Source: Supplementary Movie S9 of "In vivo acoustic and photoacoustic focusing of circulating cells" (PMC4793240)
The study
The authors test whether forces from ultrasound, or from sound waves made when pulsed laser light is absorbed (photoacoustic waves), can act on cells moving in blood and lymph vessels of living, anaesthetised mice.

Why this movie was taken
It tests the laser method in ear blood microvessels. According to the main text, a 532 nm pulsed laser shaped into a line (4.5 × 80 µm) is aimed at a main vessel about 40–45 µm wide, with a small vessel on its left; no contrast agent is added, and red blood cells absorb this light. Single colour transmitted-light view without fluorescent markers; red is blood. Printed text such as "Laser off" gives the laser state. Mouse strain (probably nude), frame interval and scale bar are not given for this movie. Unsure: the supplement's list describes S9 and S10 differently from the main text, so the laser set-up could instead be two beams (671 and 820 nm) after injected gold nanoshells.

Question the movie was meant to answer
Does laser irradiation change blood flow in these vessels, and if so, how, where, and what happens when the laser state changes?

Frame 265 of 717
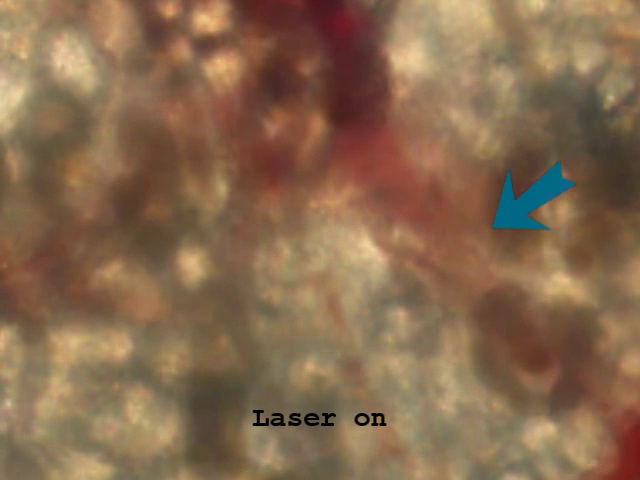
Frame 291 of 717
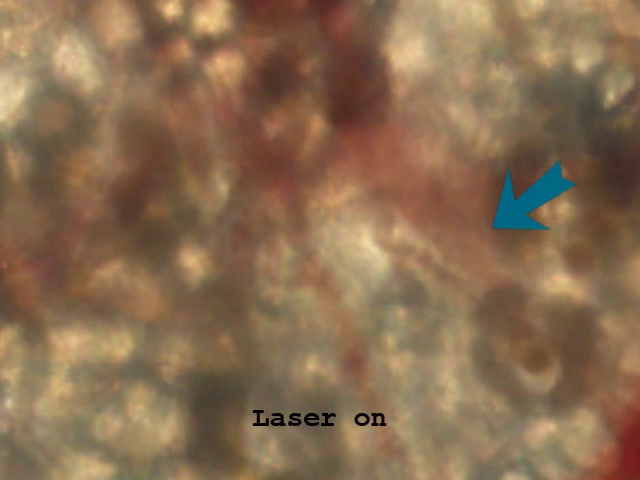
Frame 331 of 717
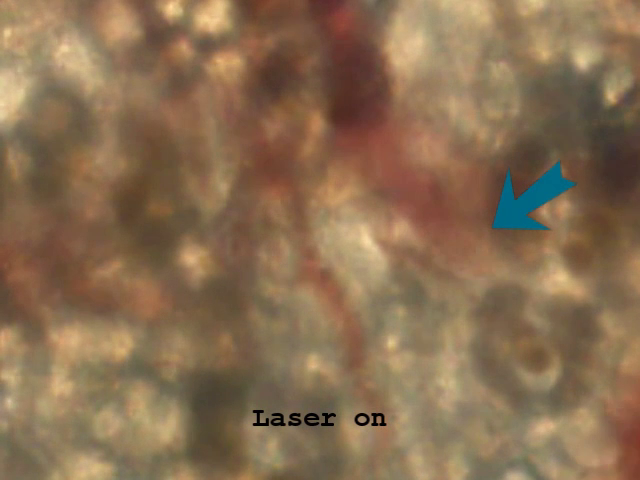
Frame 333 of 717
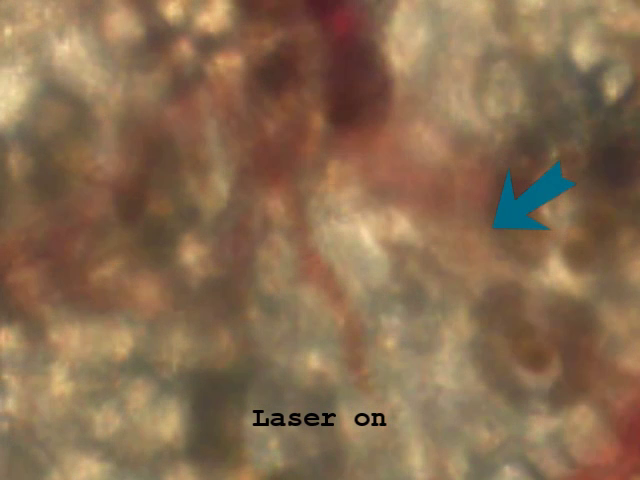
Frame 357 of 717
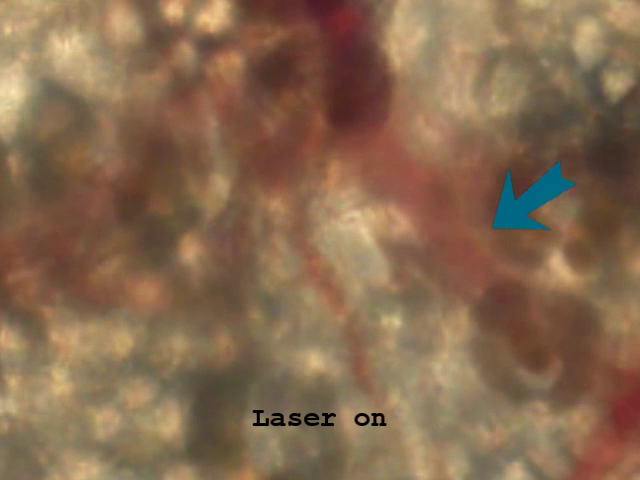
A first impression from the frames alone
A returning blood column stalls at the probable irradiated site and then falls back. Frames: at 307 blood again fills the middle stretch to about the arrow and just past it, while the far segment stays empty. By 328-331 the column fades out close to the arrow. Inference: this is the most site-specific hint of an optical or pressure barrier in the movie. The earlier general emptying is less local. However, a later refill (348-369) crosses the same place with the laser still marked on, so any barrier is leaky, intermittent or pressure-dependent. Slow to-and-fro flow could stop there by chance.

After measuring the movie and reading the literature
Blood column returns, turns back near laser mark
Once in one movie, while the laser was labelled on, blood crept back into an emptied mouse-ear vessel, paused just past the drawn laser arrow and withdrew; the cause is untested, and the turning point did not behave like the fixed-edge gap in a sister laser movie.

The tests that would settle this cannot be run: the beam is invisible, was not moved in this movie, and the event happened once. What follows is one event in one vessel.

The event itself is real. After the main vessel had emptied, blood returned from the upper end, slowed, paused for about ten frames and withdrew. Along the midline the edge goes from 162 px at frame 297 to 224 px at frames 311-317 and back to 186 px at frame 329; other settings put the turn at 216-241 px. The arrow tip projects to 194 px, so blood passed the mark first. The far stretch stayed empty, which rules out simple dimming.

The later refill cannot be read as its sequel. Between frames 331 and 333 the picture and the vessel's redness jump abruptly, so footage is probably missing.

Is it a laser barrier? The location is suggestive, and with the same detector emptied-vessel fronts appear only in the first laser-on section, in none of 238 laser-off frames. That speaks against calling the event routine for this vessel. But the behaviour is unlike the paper's clearer laser case. In S10 the left edge of the gap stays within 154-161 px for 129 frames, whereas here the edge wanders 38 px, several times the 4.5 um line by my scale estimate. S10's gap also opens before its label changes, so labels are not exact clocks. Shallow pale fronts moved back and forth past the arrow level twice with the laser labelled off.

The vessel also deflated. Tissue on its two sides moved together by about 5 px when it was emptiest and partly relaxed as blood returned. I first inferred from redness width that narrowing came before the laser. The tissue test did not bear that out: closing was under 1 px until frame 219 and grew around the label change. A laser effect on the vessel, by force or heat, therefore remains possible. No pinch unique to the turning point was found.

My preferred reading, at even odds, is a slow column rocking in a deflated, nearly stagnant vessel. Pressure balance is inferred, not measured. Heating-induced spasm, a force barrier and diversion into the side branch remain open.

The paper reports reversible cessation and cites this movie. Its text passages read and Figs 1 and 5 do not show the turn-back. Laser heating with vasoconstriction and incomplete flow loss is known.

Verdict: observation confirmed; barrier reading not supported, but not excluded.

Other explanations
1. Beam barrier (photoacoustic force), leaky or pressure dependent: about 18%. FOR: turn within 22-47 px of the arrow projection; deep fronts only in laser-on frames; authors claim cells are pushed from the beam boundary. AGAINST: edge overshoots and wanders several beam widths; no pinned edge as in S10; site crossed later with laser still labelled on (after the cut). Beam unseen, so not excluded.
2. Laser heating: local vasospasm, wall fold or transient aggregate just past the arrow: about 22%. FOR: deflation starts near the label change; line-like features beside the empty lumen f275-297; fluence 0.3-0.7 J/cm2 with RBC damage and aggregates admitted. AGAINST: no clot seen; no pinch specific to the site; paper argues nonthermal action for its ultrasound tests only, with no temperature found for S9.
3. Blood diverted into the small left branch: about 5%. FOR: small-branch redness rises 0.21 (f281) to 0.32 (f331), including during the retreat. AGAINST: filling is not flow; connection not traced.
4. Focus, drift or arrow artefact: about 5%. AGAINST: smooth movement over 20+ frames, low drift, agreeing strips.

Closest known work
PMC4793240 (opened, source): nearest. Same movie; reports laser-on flow cessation. Left as new: the advance, turn and retreat of the column tip, seen once.
PMC6765152 (opened, passages): review of laser treatment of port-wine stains; haemoglobin heating gives coagulum, vasoconstriction and sometimes incomplete flow loss. Same absorber and outcome; no moving column tip.
Not opened, abstracts only: PMC13198173 (vasomotion); PMC4913314 (simulated flow fluctuation in stenosed microvessels); PMC10646234 (optical manipulation of red cells in vivo).

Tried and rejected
Beam light in on/off differences: none. Coupled motion with the lower-right column: r=-0.08. Flow direction in f285-331: inconclusive. Pre-laser wall narrowing: my first inference from redness width, withdrawn after the tissue test. Tip threshold on raw excess redness of 0.2 found no tip; replaced by normalised fill. After the cut, block matching across the vessel is less reliable (correlations down to 0.17 at s=120). Redness path on S8 mostly missed the vessel; S8 used by eye only. Nine searches found no column stalling at a photoacoustic beam.

